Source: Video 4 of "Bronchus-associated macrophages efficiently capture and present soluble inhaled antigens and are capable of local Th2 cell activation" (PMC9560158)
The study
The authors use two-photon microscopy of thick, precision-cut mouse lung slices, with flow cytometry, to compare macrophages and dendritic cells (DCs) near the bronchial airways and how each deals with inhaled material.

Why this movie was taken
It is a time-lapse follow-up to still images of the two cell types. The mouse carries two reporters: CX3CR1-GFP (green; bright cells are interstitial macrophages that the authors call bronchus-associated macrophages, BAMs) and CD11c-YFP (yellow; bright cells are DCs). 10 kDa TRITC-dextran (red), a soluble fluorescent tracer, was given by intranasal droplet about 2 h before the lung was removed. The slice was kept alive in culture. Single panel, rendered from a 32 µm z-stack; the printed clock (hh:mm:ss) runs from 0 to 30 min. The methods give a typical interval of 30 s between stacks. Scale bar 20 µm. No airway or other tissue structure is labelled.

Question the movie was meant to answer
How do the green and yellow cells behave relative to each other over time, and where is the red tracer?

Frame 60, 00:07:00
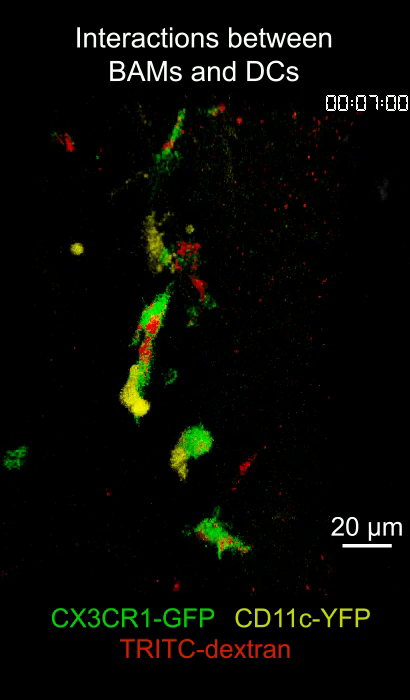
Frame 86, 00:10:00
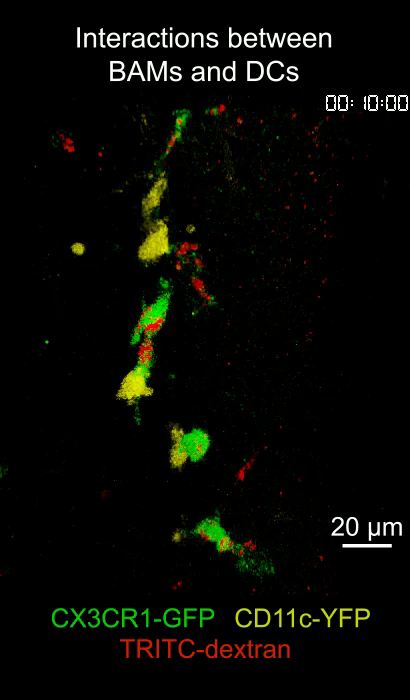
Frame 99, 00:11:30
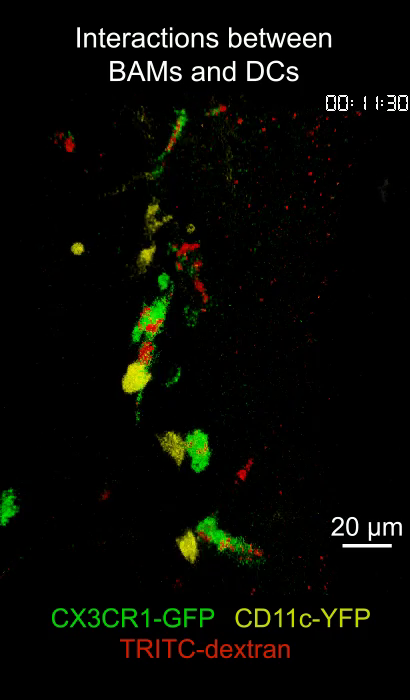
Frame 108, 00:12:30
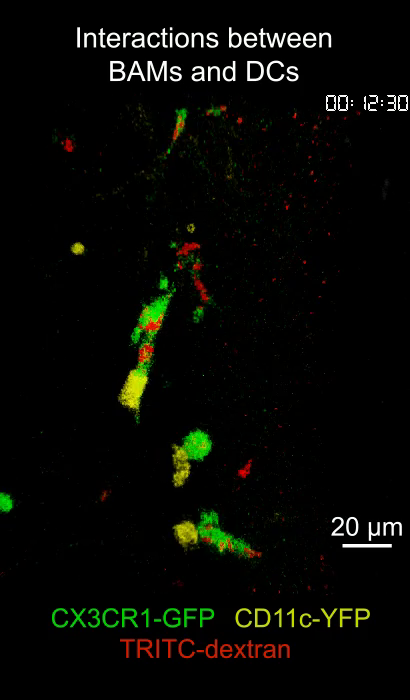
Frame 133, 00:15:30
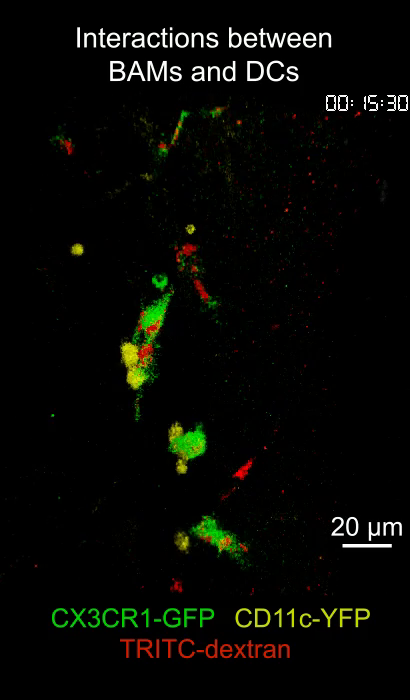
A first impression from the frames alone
The BAM forms a large GFP-rimmed ring that becomes a solid lobe within about a minute. Seen: from about 10:30 to 11:00 the rounded BAM carries a thin GFP rim around a dark core of about 4-5 µm, and by 11:30 the site is a solid lobe. No dextran or YFP is visible in the core. Known: macropinocytic cups can be this large and close this quickly. Inference: a constitutive macropinocytic cup or transient vacuole would be a direct view of fluid sampling by an airway-associated macrophage in living tissue. This BAM holds little dextran, so such cups may not explain the amount stored, or they may be sampling fluid that no longer contains tracer.

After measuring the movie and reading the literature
A lung macrophage briefly throws a ring-shaped veil
Once in a 30-minute movie, one macrophage from a mouse lung slice pushed out a thin ring-shaped flap about 8 micrometres wide that shrank to a solid bump and was gone within about a minute and a half, and the movie cannot show whether it swallowed anything.

The tests that would show fluid uptake cannot be run on this movie: single planes, faster sampling, fresh tracer and inhibitors are all missing. What follows concerns shape, in one event in one of four macrophages measured.

The ring itself is real. The movie updates every 30 s of clock time. Below the rounded macrophage the site is black at 10:00. At 10:30 a dotted perimeter appears. At 11:00 the rim is complete, 7-8 µm across at its crest, around a core that is dim (23-33) but well above background (about 1). At 11:30 a shorter solid lobe remains, and by 12:00 it has almost gone.

The first reader's phrase "becomes a solid lobe" is only half right. Of the 5.3 µm hole, 52% is solid at 11:30; of the whole outline, 38% is solid and 38% is black. The structure retracts as much as it fills. The core also contains weak GFP, and the left edge abuts the dendritic cell's lower extension.

A dim core, bright rim and second outer arc fit a thin veil or open cup seen in projection. New dim patches are frequent: 43 in four macrophages, with no large patch appearing already solid. But a count spoke against my first reading, that such veils usually turn solid. Only 4 of 43 did, 35 of 43 stayed below 10%, and the ring itself, at 29%, fell just below the cut. Some patches will be cell edges or changes in depth. By eye, a neighbouring macrophage makes one dim curled hook at 19:00, and Video 6 shows one dim meshwork that becomes solid and dim again. No second complete ring was found, and the automatic search of four other movies is uninformative because it missed the known ring.

Sealed uptake is possible but unsupported. No vesicle stands out afterwards, in a saturated rendering. A dextran-free core means little, since tracer was given about 2 h before lung removal and the slice was perfused. An unlabelled object in the core would be invisible.

The source paper says these cells extend probing dendrites; its motility figure plots whole-cell displacement and speed. No ring or cup is described in what I read. The nearest opened result is CX3CR1-GFP microglia in spinal cord slices forming and retracting cups, about 3 per 30 min in controls. What remains new is one possible instance of that behaviour in an airway macrophage, with its cause and function untested.

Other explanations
1. Sealed macropinocytic cup, about 15%. For: ring, inward movement, minute scale; cultured macrophages make macropinosomes mostly by ruffle collision (PMC8355319). Against: about half the hole's area fills and part turns black; no vesicle stands out in the body afterwards, a weak test in a saturated rendering. Lack of dextran does not discriminate: tracer was given about 2 h before lung removal and medium was perfused at 1.5 mL/min.
2. Wrap around an unlabelled cell or debris, about 10%. For: size fits. Against: the site partly fills within 30 s and is empty at 12:00. Unlabelled objects are invisible, so not excluded.
3. Axial, scan or display effect, about 9%. For: rendered movie with black clipping; dim patches are frequent and some may be processes moving in depth. Against: a ring of different shape in two independent stacks, neighbours normal, red near zero in the core.
4. Bleb, about 3%. Against: soluble GFP should fill it (established knowledge).
5. Passing dim GFP cell, about 3%. Against: appears and withdraws in place.

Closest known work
Nearest, opened: PMC7250868. Two-photon of CX3CR1-GFP microglia in spinal cord slices, about 1 min per stack; processes form and retract cups, 3.13 per 30 min in control and 15.0 after injury; one example takes about 4 min. Same reporter, slice format and transient cycle; differs in organ, injury and cups at process ends. Left as new: one possible instance in an airway-associated lung macrophage.
Opened: PMC8355319, lattice light-sheet of cultured macrophages at 5-10 s per volume; ruffle collision makes macropinosomes. Here neither ruffle collision nor sealing is resolved.
Opened in part: PMC9560158 (source), probing BAM dendrites.
Search results only, not opened: PMC5962816 (macropinosomes in living Drosophila embryos), PMC4521583 (lung Cx3cr1/Csf1r imaging), PMC7616836 (cup model), PMC4823870 (constitutive macropinocytosis).

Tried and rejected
- Claim that dim veils in these BAMs usually turn solid: rejected, 4 of 43 at the 30% cut, and the ring at 29%.
- Claim that the core fills in place: rejected, about half fills and part goes black.
- Hole detector in four other movies: missed the known case, so not used as a negative. It also found 43 and 39 unlabelled gaps in Videos 7 and 9 and 12 in Video 6, so an enclosed gap by itself is ordinary among branched cells.
- Hole detection in the main movie: a check was swamped by lettering; a check missed the broken 10:30 ring, so it undercounts. Other hits include gaps between prongs of the lower BAM.
- Retained vesicle: no distinctive dark spot.
- Near-equal summed green at 11:00 and 11:30 (29,003 and 28,816): rendered, saturated values, not evidence of conserved GFP.
- Green at the site at 12:30-13:00 is matched by red, so it is the DC.

